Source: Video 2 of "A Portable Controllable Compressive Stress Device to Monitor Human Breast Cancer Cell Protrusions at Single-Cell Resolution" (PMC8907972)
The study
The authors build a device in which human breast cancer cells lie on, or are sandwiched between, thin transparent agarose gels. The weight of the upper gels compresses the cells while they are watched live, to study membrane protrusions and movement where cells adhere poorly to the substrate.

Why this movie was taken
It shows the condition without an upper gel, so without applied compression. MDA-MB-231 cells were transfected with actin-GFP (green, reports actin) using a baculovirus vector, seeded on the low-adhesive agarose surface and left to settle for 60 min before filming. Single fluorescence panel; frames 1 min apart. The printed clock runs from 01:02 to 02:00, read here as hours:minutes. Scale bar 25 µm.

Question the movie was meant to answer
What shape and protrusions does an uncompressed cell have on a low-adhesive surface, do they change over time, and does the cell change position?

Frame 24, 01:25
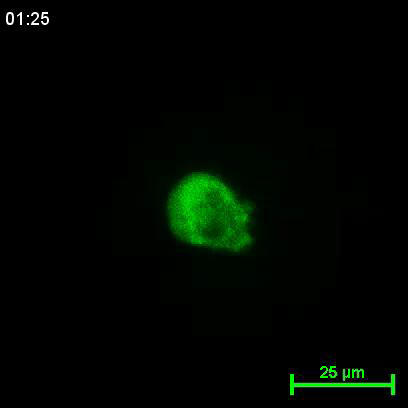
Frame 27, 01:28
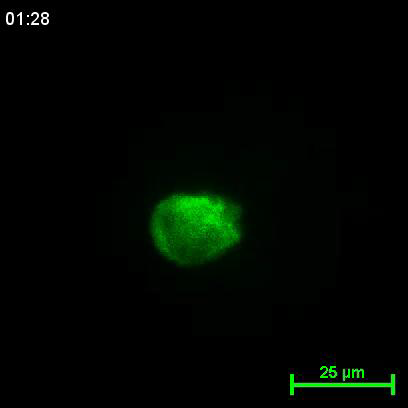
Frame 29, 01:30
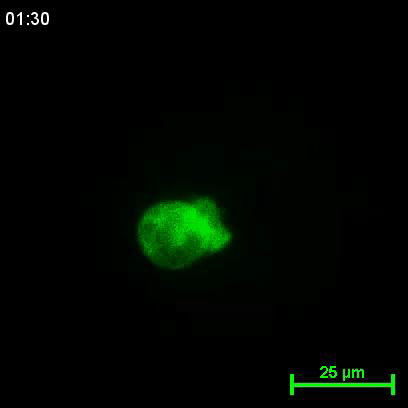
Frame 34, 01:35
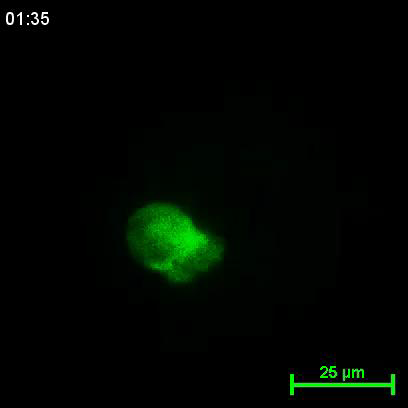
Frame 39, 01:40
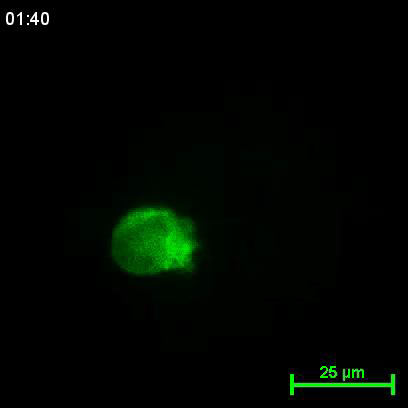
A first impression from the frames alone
The cell moves away from its protrusions mainly while an actin-rich lobe persists behind it, then stalls once that lobe is withdrawn. Seen: the smooth edge barely shifts up to 01:25. It then advances about 13 µm by 01:40, roughly 0.9 µm/min, always away from the lobed flank. It stops as the actin-rich cap collapses into a crescent at 01:41-01:43. A second large protrusion (01:52-01:57) is dimmer, has no bright actin neck and gives no advance; the smooth edge even slips back a few µm. Lobe size alone therefore does not predict movement, and actin concentration at the lobe base fits better. Inference: a contractile rear could drive rearward cortical or membrane flow, so that the cell slides or swims with almost no adhesion. Swimming by rearward surface flow is known in other amoeboid cells. Drift or rolling would have to start and stop by coincidence with the actin state. This is one cell with no landmark.

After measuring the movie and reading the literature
Blebbing cancer cell moves away from its lobes
In one bout of one filmed breast cancer cell on a non-sticky gel, the cell moved about 15 µm smooth side first, trailing its lobes; the bright actin at the lobe base peaked during the bout but did not switch on and off with the movement.

What cannot be shown comes first. The cause of the movement is untested: this field holds one cell, with no bead, nuclear, membrane or myosin signal. The only repeat test available, Video3, gave a weak lobe-trailing tendency in 1 of 3 cells.

The movie's order also needs correcting. Frames 1 and 59 are the same image, and frame 8 to 9 is a jump in place and brightness. Placing frames 2-8 after frame 59 restores continuity, and Figure 5A appears to print the join: its panels match frames 58, 59, 1, 2, 3, 4, 5, duplicate included. The bout under study lies inside the continuous stretch.

In corrected time the cell drifts slightly one way, then from about frame 18, when lobes settle on its right, moves left at 0.4 µm/min. In frames 24-39 it moves at 0.85 µm/min, 15 µm net by frame 42, then stays within about 3 µm for 25 more frames. It moves away from its lobes in 14 of 15 bout frames, but creeps toward them in 14 of 17 later lobed frames. During the bout the smooth leading side is dim and the lobed rear bright; the cell lengthens to 23 µm, then shortens as the rear catches up.

The proposed actin link is mixed. Relative base brightness follows speed away from the lobes better than lobe area does (r=0.49 against 0.12). Yet the slow first advance, frames 18-24, happens with a dim base and bright front; the cell is fastest before the base is brightest; and it stops while the base is still bright, after the large lobe has gone. The second lobe's dimness is mostly fading. The brightness switch at frames 24-26 coincides with a dark, nucleus-like disc leaving the lobe side, so reorientation or thickness may produce part of the enrichment. The largest steps are 2 µm whole-cell jumps; stage or fluid movement is not excluded. Beads in Video3 stay put, but in another session.

The paper reports blebby motility and speeds; the passages read do not place lobes at the rear or describe starts and stops. A dim smooth front with a dense contractile rear is established for stable-bleb cells, and rear contraction for swimming fat body cells and confined monocytes. Blebs usually lead, so trailing lobes in this one unconfined MDA-MB-231 cell are a modest variant.

My reading: one polarised amoeboid bout of a known kind (about 0.55). Propulsion by rearward flow remains an untested idea.

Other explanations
1. Reorientation or rolling with a dark nucleus-like disc (about 0.2 as main cause; may coexist). For: in frames 16-24 the dark disc lies on the lobe side and brightness on the smooth side; across frames 24-26 the pattern is replaced (best shifts -78° and -18°, correlations 0.64 and 0.60) and the dim zone then lies on the leading side, as fast motion begins. The 'enrichment' may partly be thick cytoplasm away from the nucleus. Against: between frames 26 and 45 consecutive patterns stay aligned (shifts within 18°, correlation 0.80-0.97), so 15 µm of continuous in-plane rotation is unlikely; out-of-plane rolling is not excluded. No nuclear label.

2. Stage, medium or gel movement (about 0.15). For: no landmark; whole-cell steps of 2.1-2.4 µm at frames 25, 29, 34, 37, 39, against a largest step of 0.72 µm for the spread cell of Video1. Against: direction matches lobe geometry; Video3 beads stay put (a separate session). Similar steps at frames 14, 59 and 7, outside the bout, include shape change.

3. Lagging rear as anchor, then retraction: right edge at 234-241 px in frames 28-33 while the left edge advances from 140 to 128 px. Compatible with the leading explanation; not separable from surface flow here.

4. Fading or focus: total intensity falls about 40% over the movie; explains much of the dim second lobe, not the start of motion.

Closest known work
Nearest, PMC4328143 (opened at passages; Ruprecht 2015): stable-bleb cells with a sparse actomyosin front, dense contractile rear, density gradient and rearward flow, motile in adhesive and non-adhesive confinement. Same: smooth dim front, dense rear, reversible polarity. Differs: zebrafish cells, confinement, about 17 µm/min, flow and myosin measured. Left as new: only that one unconfined MDA-MB-231 cell shows a similar polarity, with lobes trailing.

PMC12148041 (opened at passages): Drosophila fat body cells swim by contractile actin waves at the rear, with elongation then rounding; it also describes T-cell and RhoA-driven macrophage swimming by rearward flow. Differs: in vivo, waves and genetics shown.

PMC11068741 (opened at passages): monocyte movement correlates with rear myosin; poorly motile cells lack a contractile rear. Differs: confined in channels, small blebs mainly at the leading edge.

PMC9337749 (opened at passages): review; blebs form at the front and are suppressed at the ezrin-rich rear; cites Lorentzen 2011 (rigid ezrin-rich uropod-like structure directs movement of blebbing cells), not opened. Differs: here lobes trail.

PMC9614430 (opened at passages): review of Walker cells driven by cortical flow with rear myosin, and amoeboid swimming.

PMC4749172 (opened at passages): blebbing Walker cells on 2D with blebs at the leading edge.

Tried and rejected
Treating frames 1-8 as the early phase: rejected, they continue frame 59. Lobe area as predictor of speed: r=0.12. Base brightness as an on/off switch: rejected by frames 18-24, 40-43, 50, 56 and 11. Fixed-axis correlations with circular-shift test: none below p=0.05; cell length gave p=0.06. First Video3 tracking followed the phase halo and switched cells, discarded; repeated with tighter outlines. Automatic lobe direction is misplaced in a few frames (25, 36, 3, 10), kept in the averages where lobe area exceeded 25 µm². Video4 is a screen recording of compressed cells; its speed plot was not used.

